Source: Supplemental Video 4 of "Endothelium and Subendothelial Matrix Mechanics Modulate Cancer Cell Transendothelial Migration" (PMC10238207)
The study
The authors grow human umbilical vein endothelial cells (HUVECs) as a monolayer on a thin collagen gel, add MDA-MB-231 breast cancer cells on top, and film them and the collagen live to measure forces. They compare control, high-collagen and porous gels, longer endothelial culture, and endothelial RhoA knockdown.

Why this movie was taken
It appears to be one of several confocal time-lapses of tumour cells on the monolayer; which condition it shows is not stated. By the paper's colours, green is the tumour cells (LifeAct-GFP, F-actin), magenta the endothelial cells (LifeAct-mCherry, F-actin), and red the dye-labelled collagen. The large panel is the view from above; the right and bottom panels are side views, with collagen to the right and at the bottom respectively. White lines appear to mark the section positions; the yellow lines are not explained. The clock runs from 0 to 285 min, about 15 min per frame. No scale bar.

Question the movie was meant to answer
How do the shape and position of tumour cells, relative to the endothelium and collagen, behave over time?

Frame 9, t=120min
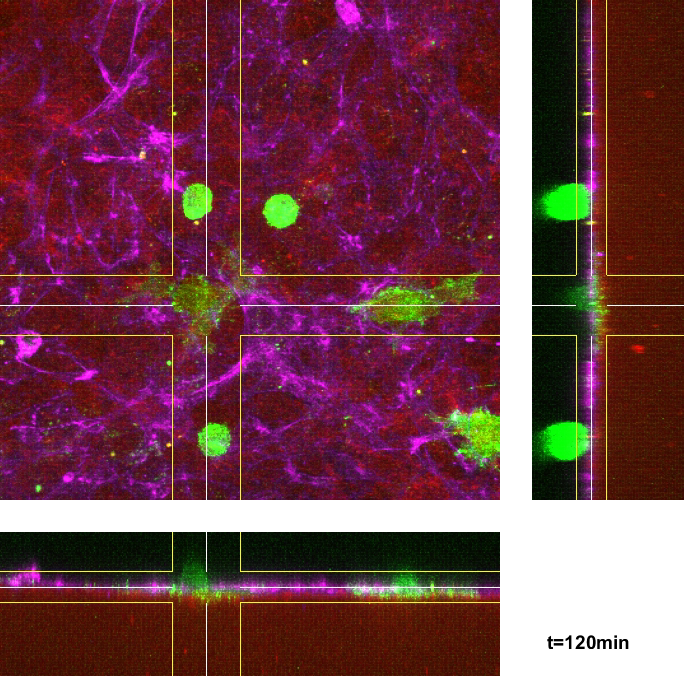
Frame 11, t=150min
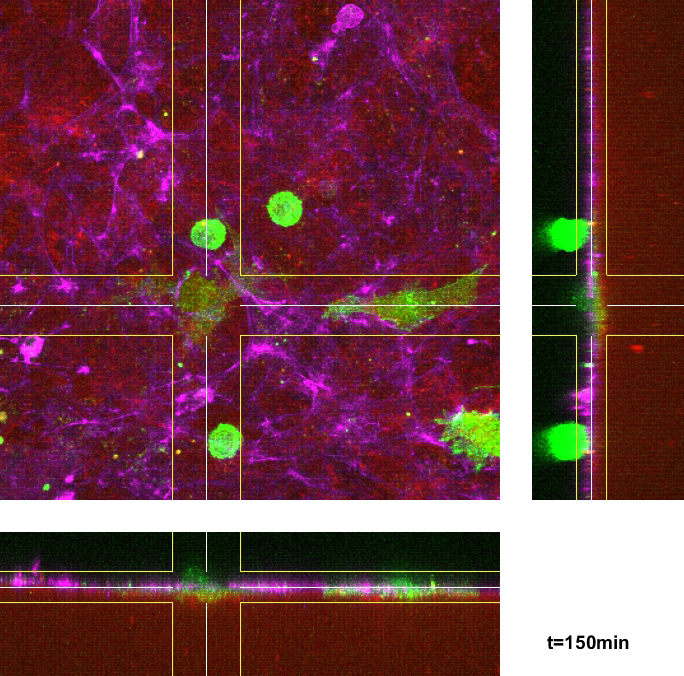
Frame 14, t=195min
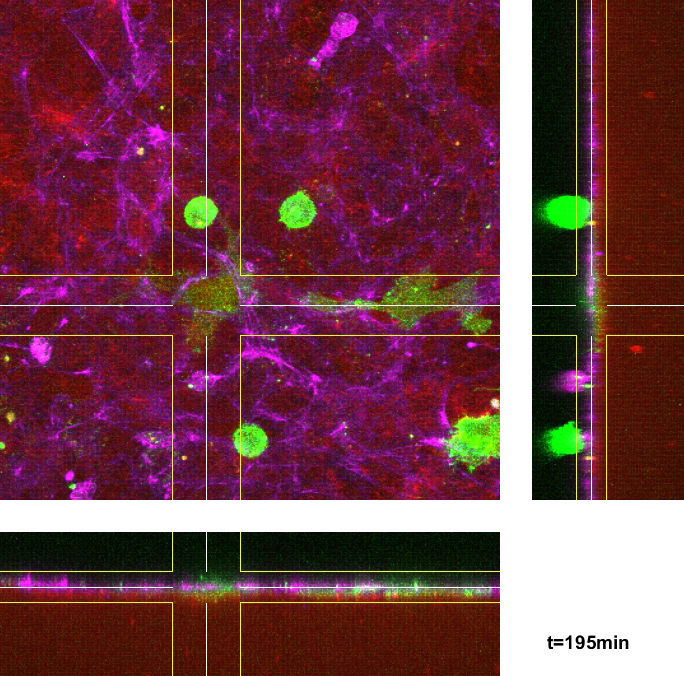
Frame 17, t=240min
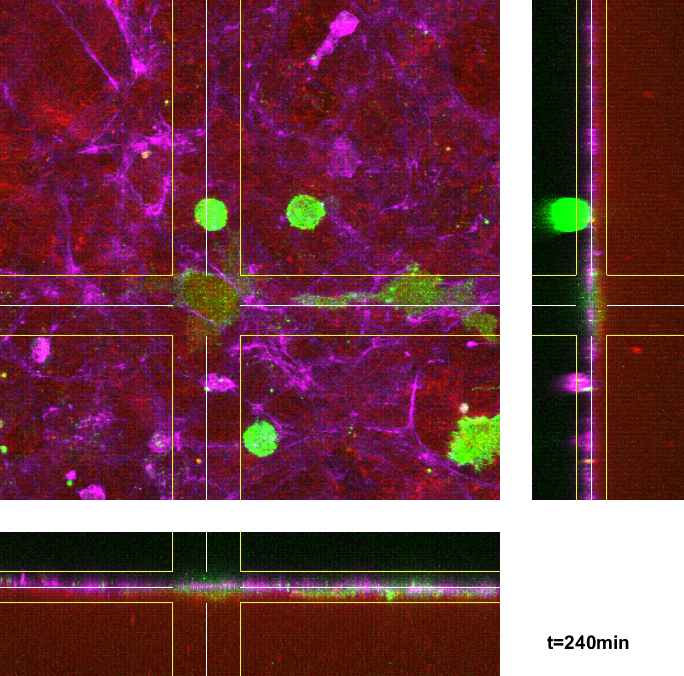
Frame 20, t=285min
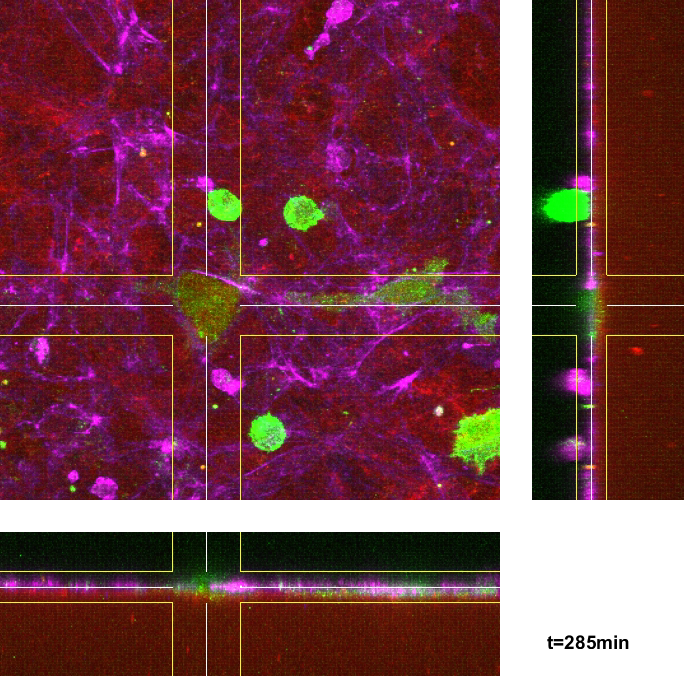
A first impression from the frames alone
A small round body travels steadily from the spreader toward the endothelial edge. From about 195 min, a compact body bright in several channels lies beside the early spreader near the field edge. It moves almost straight away from the spreader until 285 min, covering more than one rounded-cell diameter. The spreader's near edge hardly moves and the endothelial edge shifts only modestly. The steady, one-way path does not look like diffusion or free-floating debris. Inference: it may be carried on a thin endothelial lamella whose cortical actin is too sparse to see, be pulled on collagen strained by the contracting edge, or be a tumour or endothelial fragment being collected. If it rides on endothelium, the actin-poor zone is not bare. The notes do not mention it.

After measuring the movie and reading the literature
A bright speck trails a retreating endothelial edge
In one film a single small speck, bright in every colour, slides about 1.7 cell widths across collagen behind a retreating endothelial edge; it is probably debris, perhaps on or in a dim moving endothelial cell, but what carries it was not shown.

First, what is missing: the idea of a hidden endothelial carrier needs a membrane or junction label and the raw z-stack, and neither exists here. The only available test, whether faint magenta texture in the zone moves with the body, did not support it in the 2 of 5 intervals that can discriminate.

The movie shows breast cancer cells settling on a HUVEC sheet over collagen. Beside the tumour cell that spreads first, near the right border, a magenta-poor zone widens. One small round body crosses it.

That body is real: 7 of 7 frames, 6 of 6 steps leftward, 56.8 px net along a 58.4 px path, about 1.7 rounded-cell diameters in 90 min. The description needs correction. The body enters from the field border rather than leaving the spreader, skims past that cell, and moves in a burst of 5 to 20 px steps. The endothelial edge also moves, about 36 px.

Drift is excluded by a nearly fixed landmark and a fixed fibre. Collagen strain is unlikely: in 3 of 5 intervals red texture is static while the body moves; in the other two the retreating rim confounds the match. A common current is unlikely, since a nearby yellow punctum travels down-right.

The body does follow the endothelium's timing. The rim shifts 0, 18, 10, 6 px left; the body takes about 7, 20, 13, 7 px one frame later. This holds in 4 of 4 intervals but was found afterwards, and the same-frame match is poor. Nor is it a rigid ride: the body gains about 20 px on the rim and outruns the zone's centroid, 56 against 26 px, although the border cuts the zone.

I infer debris on or in a dim endothelial cell (about 0.5). The zone is about one endothelial cell wide and no darker than an adjacent dark area, but that area could itself be a gap. Loose debris or a tether over a true gap remains open; the body's height cannot be read.

A moving multi-colour body occurs in 1 of 4 comparable movies: Video 5's orange one moves about 67 px in three frames, then nearly stops. The other three were only viewed. The source text, Fig. 3 and Fig. S15 describe no such body; Fig. 4 could not be opened. The nearest known result is bead transport on lamellipodia; HUVECs also take up particles.

Verdict: one real, passive-looking body with an unproven carrier. Its wider value is a caution that low LifeAct signal need not mean bare matrix.

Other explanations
1. Debris loosely on bare gel, moved by medium flow: about 0.2. For: multi-colour bodies are common; static faint texture. Against: a nearby yellow punctum goes down-right, about (411,436) to (440,485), and others differ again, so no common flow. Particles above the sheet were not compared.
2. Tethered to and pulled by the retreating rim over a real gap: about 0.17. For: the one-frame lag, and the static texture. Against: no strand seen in any channel.
3. A small motile cell or tumour fragment moving itself: about 0.1. For: straight path. Against: round, constant size, no protrusions, equally bright in the collagen channel.
4. Pulled on strained collagen: about 0.02. Against: 3 of 5 intervals static while the body moves, and static ridge in kymograph.
5. Stage drift or display artefact: about 0.01. Against: static landmarks.

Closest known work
Nearest: PMC5299216 (opened): a bead bound to a lamellipodium is carried with actin flow, mean 46.6 nm/s. Same: a cell can carry an attached passive particle directionally. Differs: fibroblast, 1 um coated bead, seconds, towards the nucleus; carriage shown there, only inferred here.
PMC4859537 (opened): says endothelial cells can internalise clots and apoptotic debris, and shows HUVEC uptake of Listeria. Same: HUVECs can take up particles. Differs: no debris track beside tumour cells.
PMC8475594 (abstract only): collective endothelial migration in monolayers.
PMC10238207 (source; opened): gaps at transmigration, no travelling body.
Left as new: one track of one body in this setting; no new mechanism.

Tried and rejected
Phase correlation on red-minus-blue patches: inconsistent shifts, void patch summing to about -5 px in x; only a rough check against large drift. A red-ridge peak finder failed on the field edge; replaced by masked correlation. First puncta tracking swapped identities; the stricter run still has swaps and missed the body and the yellow punctum, so it shows only that there is no common direction. Zone segmentation is cut by the field border and merges with the upper dark area at frames 12 and 17. Body height: the side views appear to be slabs between the yellow lines and the body (x>=438, y 403-411) lies outside both. If the plan view is likewise a slab it lies within about 15 display px of sheet level (inference); the green signal I used to test the slab reading was saturated at all frames and gave no answer, so that reading rests on the look of a check. Comparable larger bodies sit above the sheet, small puncta at it. No further test could be run at the second check: all 40 calls were used.

